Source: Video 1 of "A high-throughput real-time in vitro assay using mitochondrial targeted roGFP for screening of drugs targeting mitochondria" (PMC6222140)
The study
The authors make human cancer cell lines that stably express a redox-sensitive GFP in mitochondria (mt-roGFP), and test it as a live sensor of mitochondrial damage for drug screening, with several imaging platforms and flow cytometry.

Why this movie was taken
To follow mitochondrial redox state and mitochondrial permeabilization together in the same living cells. U2OS osteosarcoma cells stably expressing both mt-roGFP and Smac-mCherry were treated with cisplatin (150 µM) and filmed by fluorescence time-lapse. Left panel: red signal, taken to be Smac-mCherry, a tagged mitochondrial intermembrane space protein; its location and spread in the cell report whether mitochondria are permeabilized. Right panel: same field, mt-roGFP excitation ratio (405/488 nm) in false colour, scale about 0 (blue) to 2 (red); a higher ratio means more oxidized. The panels are not labelled in the frames. Printed clock (h:min:s) runs from 0:00 to about 17:30. Scale bar 20 µm.

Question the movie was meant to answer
How do the mt-roGFP ratio and the Smac-mCherry signal behave over time in individual cells during cisplatin treatment, and how are they related in time?

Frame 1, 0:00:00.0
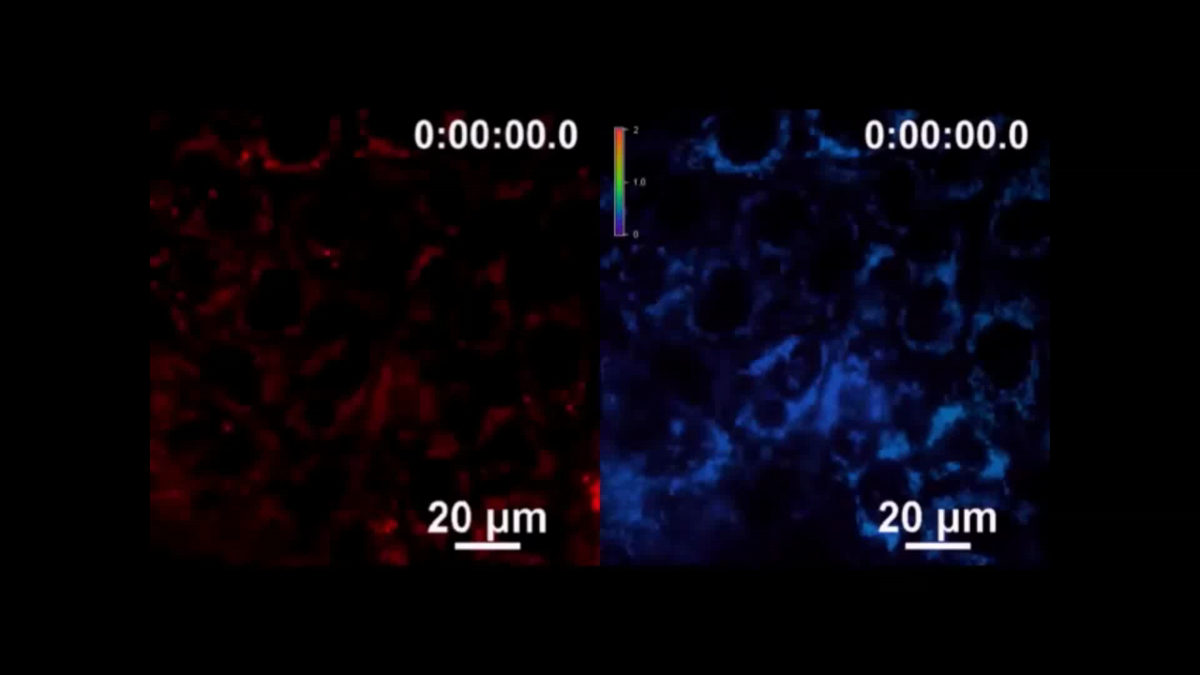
These osteosarcoma cells carry two reporters in the same mitochondria. The mt-roGFP, presumably in the matrix, has a cysteine pair that forms a disulfide when its surroundings oxidize; roGFPs generally track the glutathione pool, which NADPH-dependent enzymes keep reduced against the peroxide leaking from respiration. Smac-mCherry sits outside the inner membrane, in the intermembrane space, and stays there while the outer membrane is intact. Cisplatin crosslinks DNA and can also damage mitochondria directly. In other work, such stress activates BAX and BAK, which perforate the outer membrane; Smac then escapes to the cytosol and relieves XIAP's block on caspases. The experiment asks whether matrix oxidation comes before, with or after that escape in each cell.

At the start the mitochondria are reduced: the mt-roGFP ratio is near the bottom of its scale in every visible cell. It differs modestly between neighbours, slightly higher in some cells toward the lower right, so the cells probably begin with somewhat different redox set points. Smac-mCherry is weak but lies in patches and partial rings around signal-free nuclei, largely matching the roGFP pattern, as expected if mitochondria still retain it. Individual mitochondria are not resolved, so this supports intact outer membranes without proving it for every cell.

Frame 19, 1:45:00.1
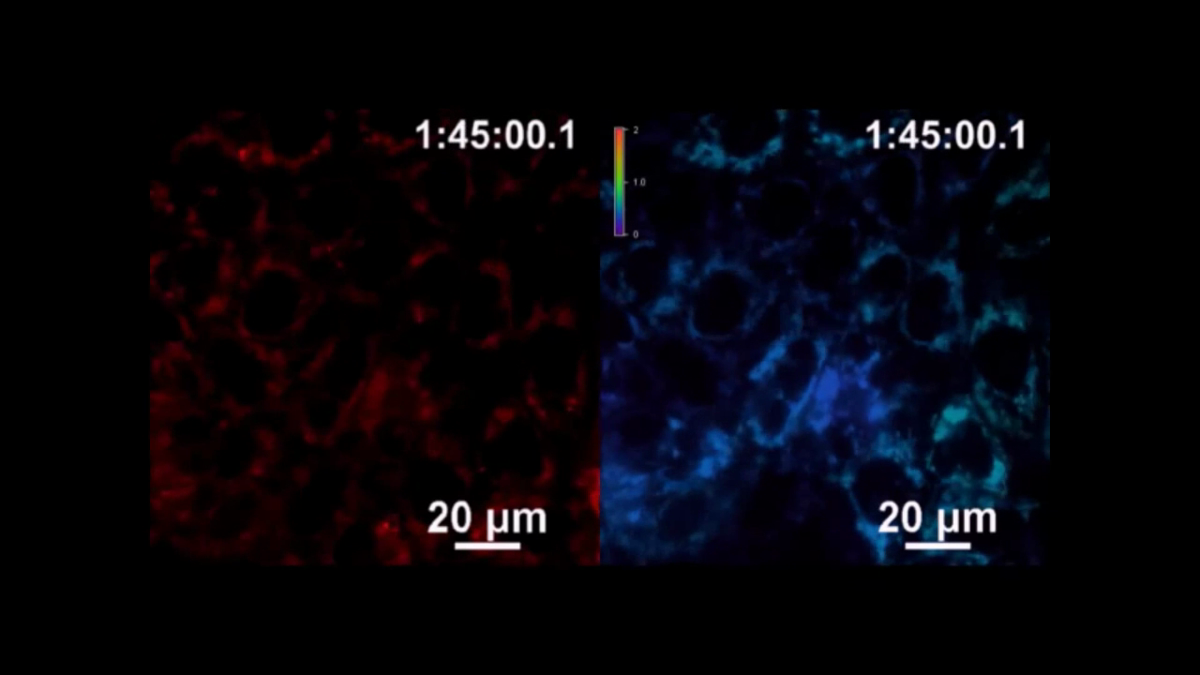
The mitochondrial matrix has become mildly oxidized while the cells still appear to hold Smac inside their mitochondria. The mt-roGFP ratio rises by roughly 0.05 to 0.1 in most cells, from about 0.35 to 0.4-0.5 on the 0-2 scale, and nearly all of this appears in the first 15 to 30 minutes. The lower-right cells, already the highest at the start, rise about as much as others and so stay ahead. The central cell barely leaves its starting ratio, so the response differs from cell to cell.

Smac-mCherry keeps its perinuclear patches and rings around dark nuclei, with no new diffuse filling of any cell. The central cell's signal was hazy from the outset and has not changed, so it does not indicate release. Early, modest oxidation therefore does not require detectable outer-membrane permeabilization.

A step this early probably precedes a DNA-damage death response. In other cancer cells cisplatin raises mitochondrial oxidants by damaging mitochondria directly, independently of nuclear damage, but over many hours (PMC3834214), so reaction with mitochondrial thiols is a likelier guess here. Without an untreated control, a response to medium change or to the first illumination remains possible.

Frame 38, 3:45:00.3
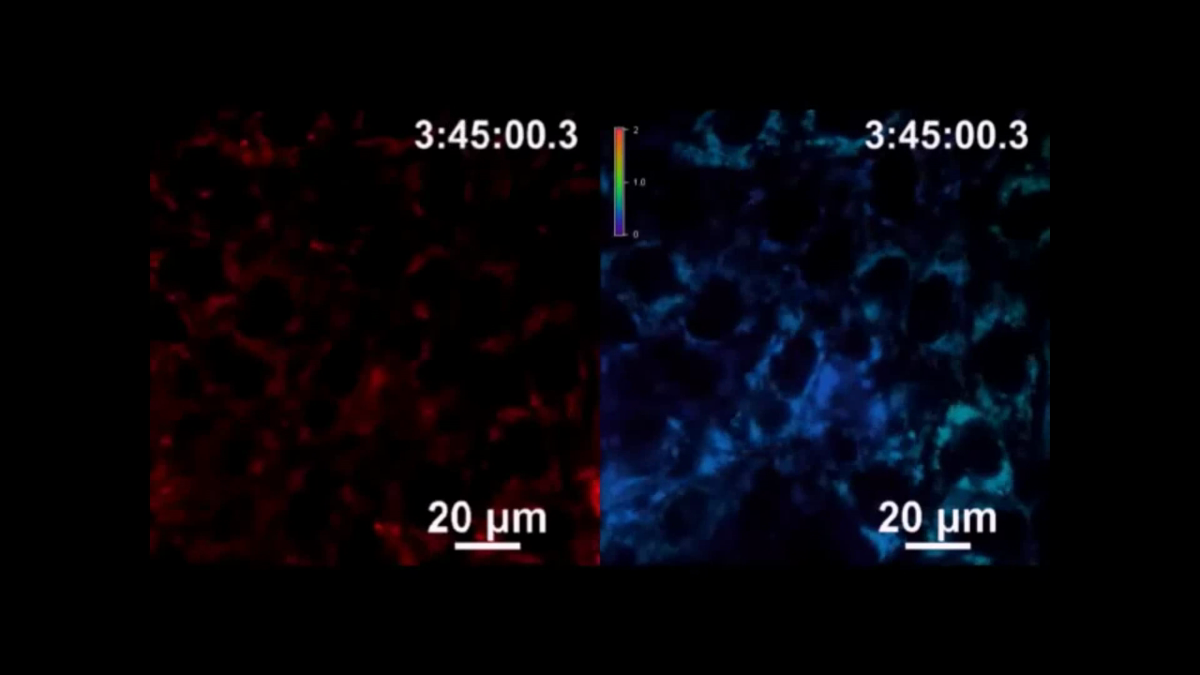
The mitochondria now hold a mildly oxidized state rather than sliding steadily toward full oxidation. Over these two hours the mt-roGFP ratio changes little: the lower-right cells remain the most oxidized, still below mid-scale, and the central cell stays among the most reduced, with at most a slight rise. The early climb has therefore slowed to a near plateau. Peroxide production and thiol damage are probably being matched by glutathione and thioredoxin reduction, which draw on NADPH.

Smac-mCherry remains in patches around dark nuclei. Some outlines, such as the ring around the upper-left nucleus, have become less distinct, but mt-roGFP around that nucleus also thins and shifts. Mitochondrial movement, cell-shape change or focus drift explains this better than release, which should spread Smac through the cell while leaving the matrix probe in place. No cell shows clear permeabilization, so modest oxidation has now lasted hours without detectable Smac escape.

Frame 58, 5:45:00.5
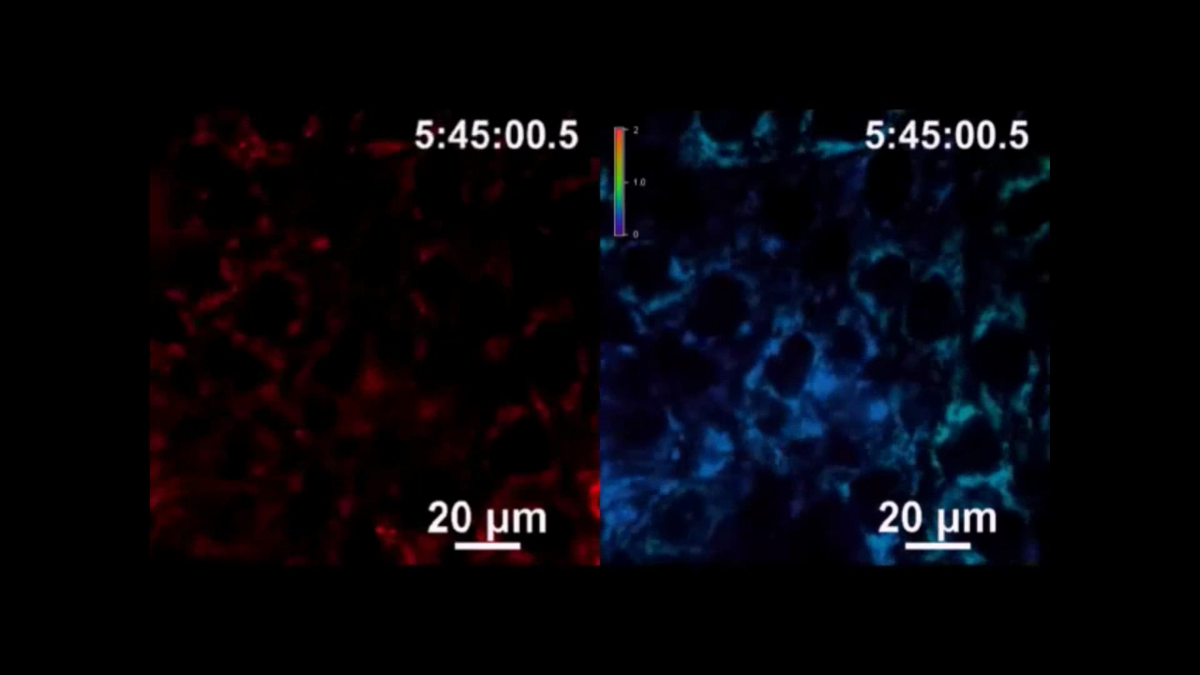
One cell has now probably permeabilized its mitochondrial outer membranes, the first Smac release in view. It lies partly outside the field at the upper-left edge. Its Smac-mCherry strands fade by about 5:00, a blur begins at 5:15, and by 5:30 a smooth haze two to three times brighter than before fills the visible part of the cell and persists. The change takes two or three 15-minute intervals, as expected if BAX/BAK pores let the intermembrane protein into the cytosol. Only a sliver of this cell is visible, so a cell shifting into view is not fully excluded. Its mt-roGFP ratio starts to rise in the same half hour, to about the level of the more oxidized cells and no further.

Elsewhere the near plateau holds. The central cell's ratio edges up slightly (about 0.38 to 0.41), the lower-right cells hardly change, and all remain below mid-scale, so glutathione- and NADPH-dependent reduction probably still almost matches oxidant production. Smac-mCherry stays in perinuclear patches, and its ring around a left-of-centre nucleus is now more distinct, which argues against release there. The first release therefore comes in one cell against an almost flat, mildly oxidized background, without a field-wide oxidation step to trigger it.

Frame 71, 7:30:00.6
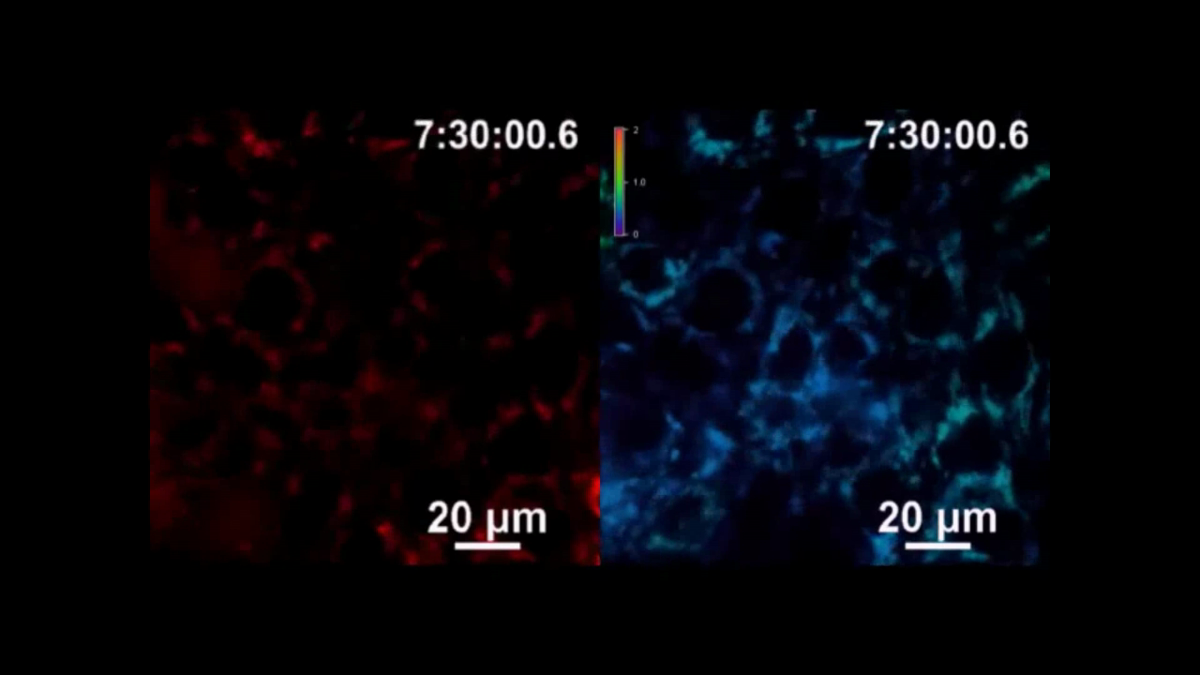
Two more cells on the left, after the one at the upper-left edge, have probably permeabilized their mitochondrial outer membranes. In the lower-left cell, Smac-mCherry changes from perinuclear strands to a faint haze by 7:00, which strengthens through 7:30. In the upper-left cell, bright strands persist at 7:00, then give way at 7:15 to a haze that strengthens by 7:30 and covers the previously dark nucleus. Meanwhile mt-roGFP still outlines both nuclei, so loss of focus is an unlikely cause: the intermembrane protein has spread while the matrix probe stays put. The upper-left switch takes about one 15-minute interval, fitting the abrupt BAX/BAK pore opening known from other work; the lower-left one builds over at least half an hour, perhaps because its mitochondria do not all open together.

The edge cell, hazy since about 5:30, shows what can follow: its ratio climbs from about 0.47 at 6:00 to nearly 0.65 by 7:30, the highest in view, while cells that keep Smac stay near 0.4 to 0.5. In the two new releasers no sharp mt-roGFP jump comes first; the lower-left ratio rises only slightly around release and the upper-left one barely changes. The more oxidized lower-right cells still show patchy Smac, so oxidation level alone does not set release order; differing BCL-2-family balance may.

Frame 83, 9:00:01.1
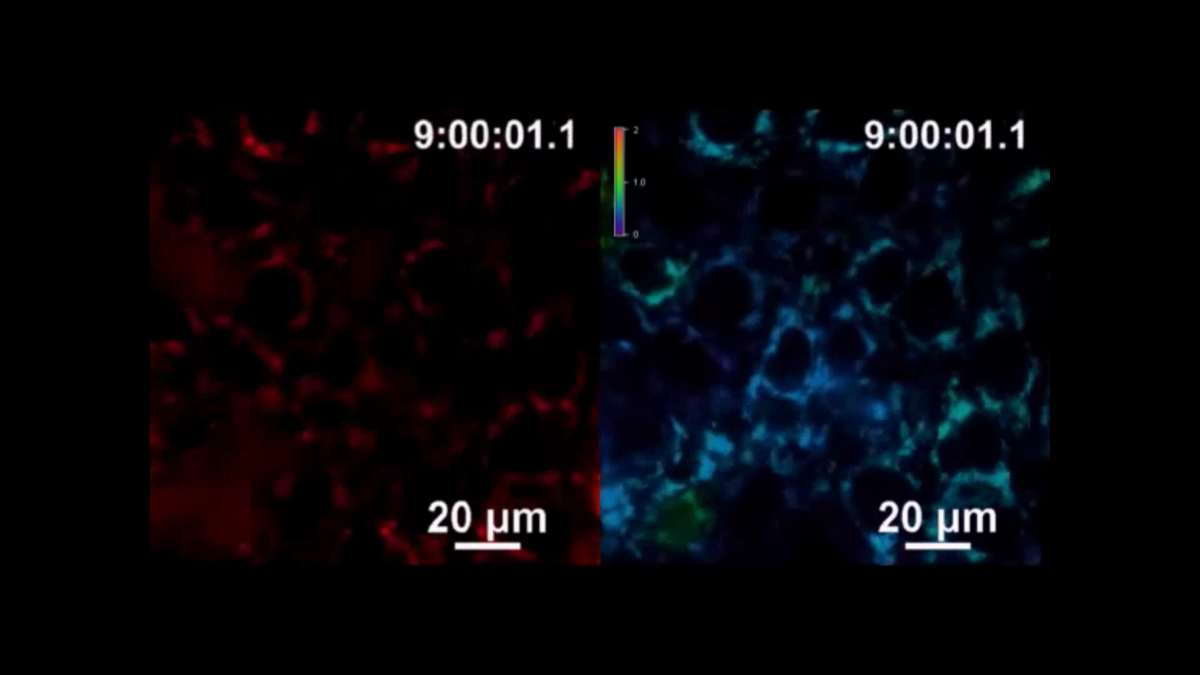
The permeabilized cells are now oxidizing their mitochondria further, so strong oxidation follows Smac release here. The edge cell, which released first, reaches about 0.9 by 9:00, just short of mid-scale, while its Smac haze begins to weaken. In the lower-left cell the mt-roGFP ratio climbs from 7:30-7:45 and reaches about 0.7 by 9:00. The upper-left cell, which released at about 7:15, stays hazy for Smac and shows a clear rise only by 9:00. Cytochrome c loss and caspase damage to respiratory complexes probably raise superoxide while NADPH supply fails.

Between 8:30 and 9:00 the lower-left cell's mt-roGFP also changes from a ring to a glow filling its nuclear area. The probe may be leaking from ruptured mitochondria; in other U2OS cells BAX/BAK pores widen after release until the inner membrane can herniate and break, shown with caspases blocked (PMC6120664). The cell may instead be rounding up and bringing mitochondria over the nucleus; a dim, blurred signal also makes the ratio less certain.

More cells are probably releasing. From 8:30 Smac haze spreads through the clumped mitochondria above the lower-left cell, by 9:00 the bright mass beside it at the left edge also turns smooth, and a faint patch in the upper middle appears by 8:00 with slightly raised mt-roGFP. The lower-right cells keep patchy Smac and their earlier, mild oxidation.

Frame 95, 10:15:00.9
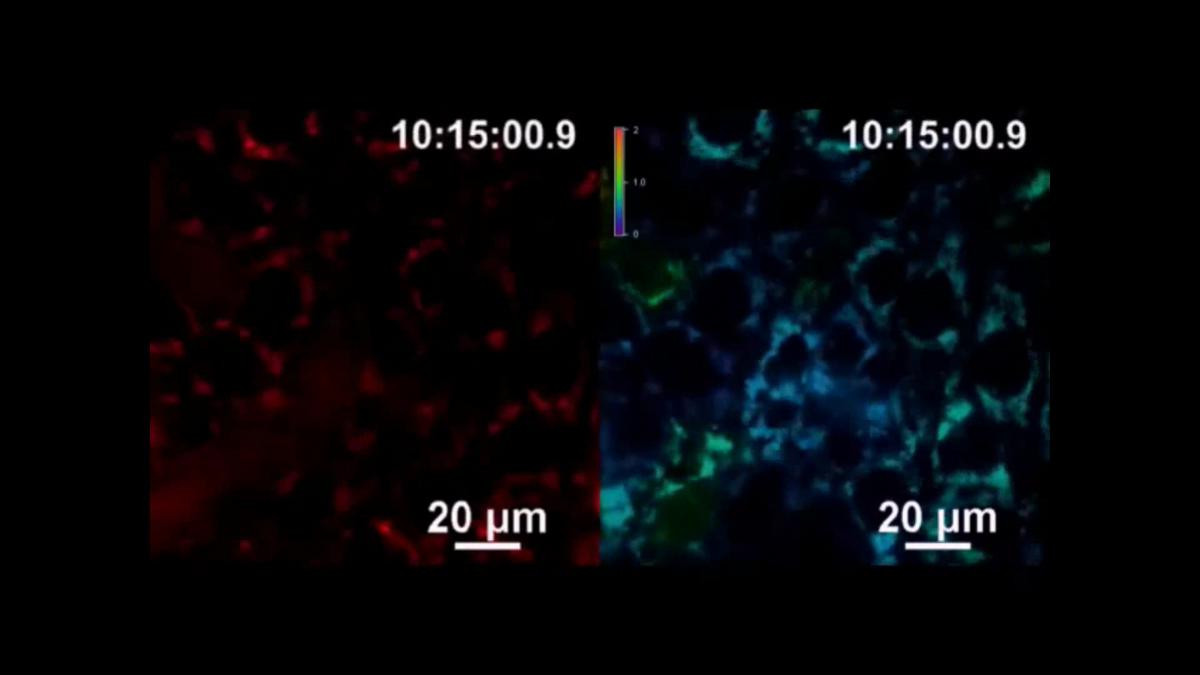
Dying cells are now losing their released Smac altogether as their matrix oxidizes further. In the lower-left cell the Smac-mCherry haze, still strong at 9:00, drops steeply between 9:15 and 9:45 and is almost gone by 10:15, after its mt-roGFP ratio had already climbed and the probe had filled the nuclear area. The small upper-middle patch also loses its haze by about 10:00 while its ratio keeps rising. The upper-left cell moves closer to mid-scale, and from 9:30 its mt-roGFP fills the nuclear area as its Smac fades more slowly. The edge cell passes mid-scale with its haze about halved. Neighbouring Smac patches do not dim, so bleaching cannot explain the loss; plasma membrane rupture or degradation could, and no marker here separates them.

The clumped mitochondria just above the lower-left cell oxidize steadily from about 9:30. A new Smac haze appears left of and below the central cell at 9:30 and strengthens, suggesting another permeabilization. Matrix mt-roGFP beside it is still fairly reduced, with only a slight rise by 10:15, so release again appears to lead the strong oxidation. The lower-right cells keep patchy Smac and milder oxidation, so this second phase follows permeabilization rather than cisplatin exposure time alone.

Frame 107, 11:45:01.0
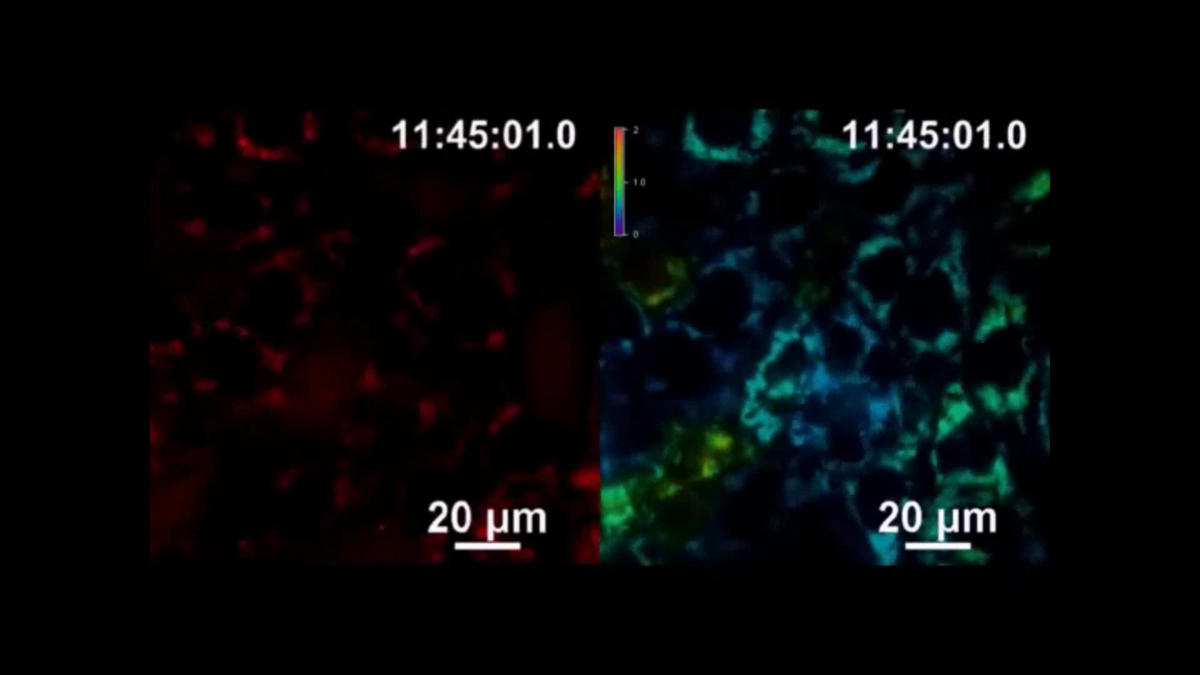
Another cell, at the right edge, now probably permeabilizes its mitochondria and then oxidizes. Smac-mCherry strands beside its nucleus disappear by about 10:45, while a faint haze appears over the nuclear area and strengthens through 11:45. Its mt-roGFP still surrounds that nucleus, and the ratio changes little until 11:00, then climbs visibly by 11:30 to 11:45. This cell was among the more oxidized ones, so early oxidation did not protect it or make it release first. A dimmer cell in the upper middle, toward the right, also turns hazy for Smac by 11:30, with mt-roGFP beside it still only about a quarter of full scale.

The cell left of centre, hazy for Smac since 9:30, now oxidizes too, with a lag of an hour or more. The central cell nearby stays more reduced, which favours a cell-by-cell cause. Lag may reflect how long remaining NADPH and glutathione last after respiration fails, though that is a guess.

The clumped mitochondria above the lower-left cell lose their Smac haze between 10:15 and 10:45 and then pass mid-scale, so disappearance of the soluble protein again marks a late stage. The upper-left cell also reaches mid-scale as its haze fades, and the edge cell moves well beyond it. The lower-left cell has no Smac left, and its dim mt-roGFP makes its ratio uncertain.

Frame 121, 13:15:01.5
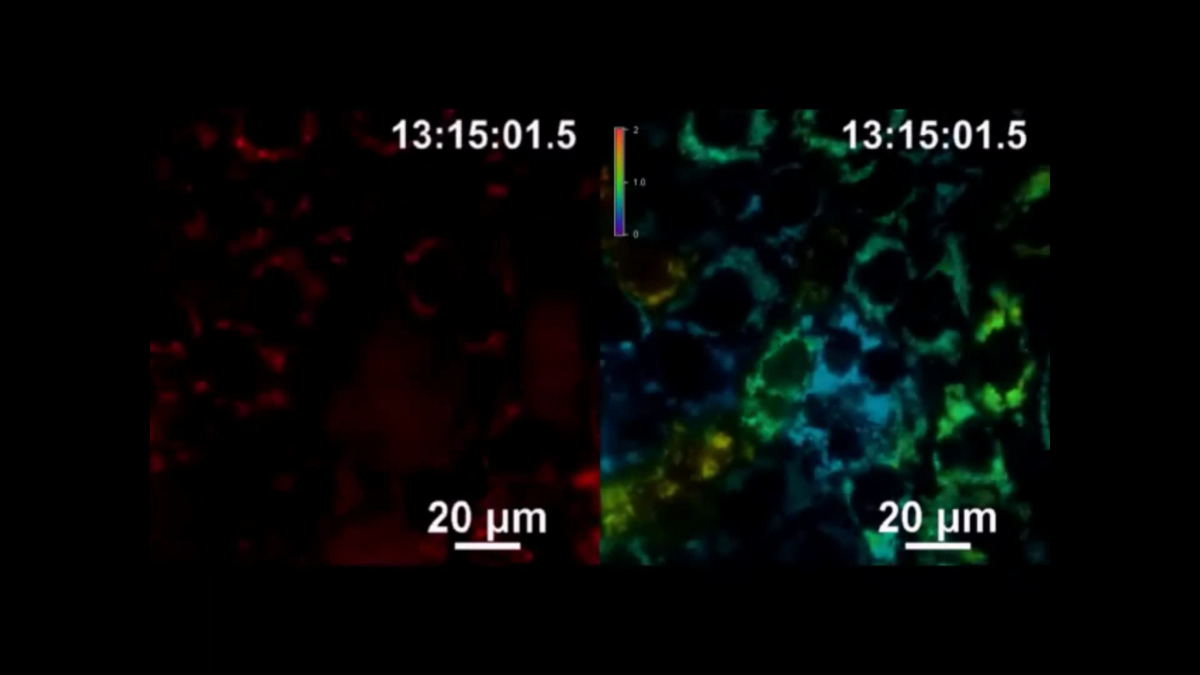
The central cell now probably releases its Smac, giving a cleaner test of the sequence because its matrix is still quite reduced. Its remaining Smac-mCherry patches disappear, a faint haze shows by 12:30, and by 12:45 diffuse signal spreads widely through the cell. The mt-roGFP still surrounds several dark nuclear areas, so this may be one multinucleate cell or a tight cluster, and its ratio rises only slightly by 13:15. Low oxidation therefore delayed release at most; it did not prevent it. Another haze builds near the bottom from about 12:00 as bright strands there vanish, but weak mt-roGFP leaves its redox state uncertain.

The cell left of centre, hazy since 9:30, oxidizes further as mt-roGFP fills its nuclear area from about 12:30. Its Smac haze is steady until 12:45, then disappears almost completely between 13:00 and 13:15. The upper-middle haze that appeared at 11:30 also goes by 13:15. Loss this abrupt, while other cells keep their Smac, looks more like escape through a ruptured plasma membrane than gradual degradation, though no membrane dye tests it.

The right-edge cell climbs toward mid-scale. Upper cells that keep Smac patches drift upward too, more slowly, so part of the oxidation proceeds without detectable release.

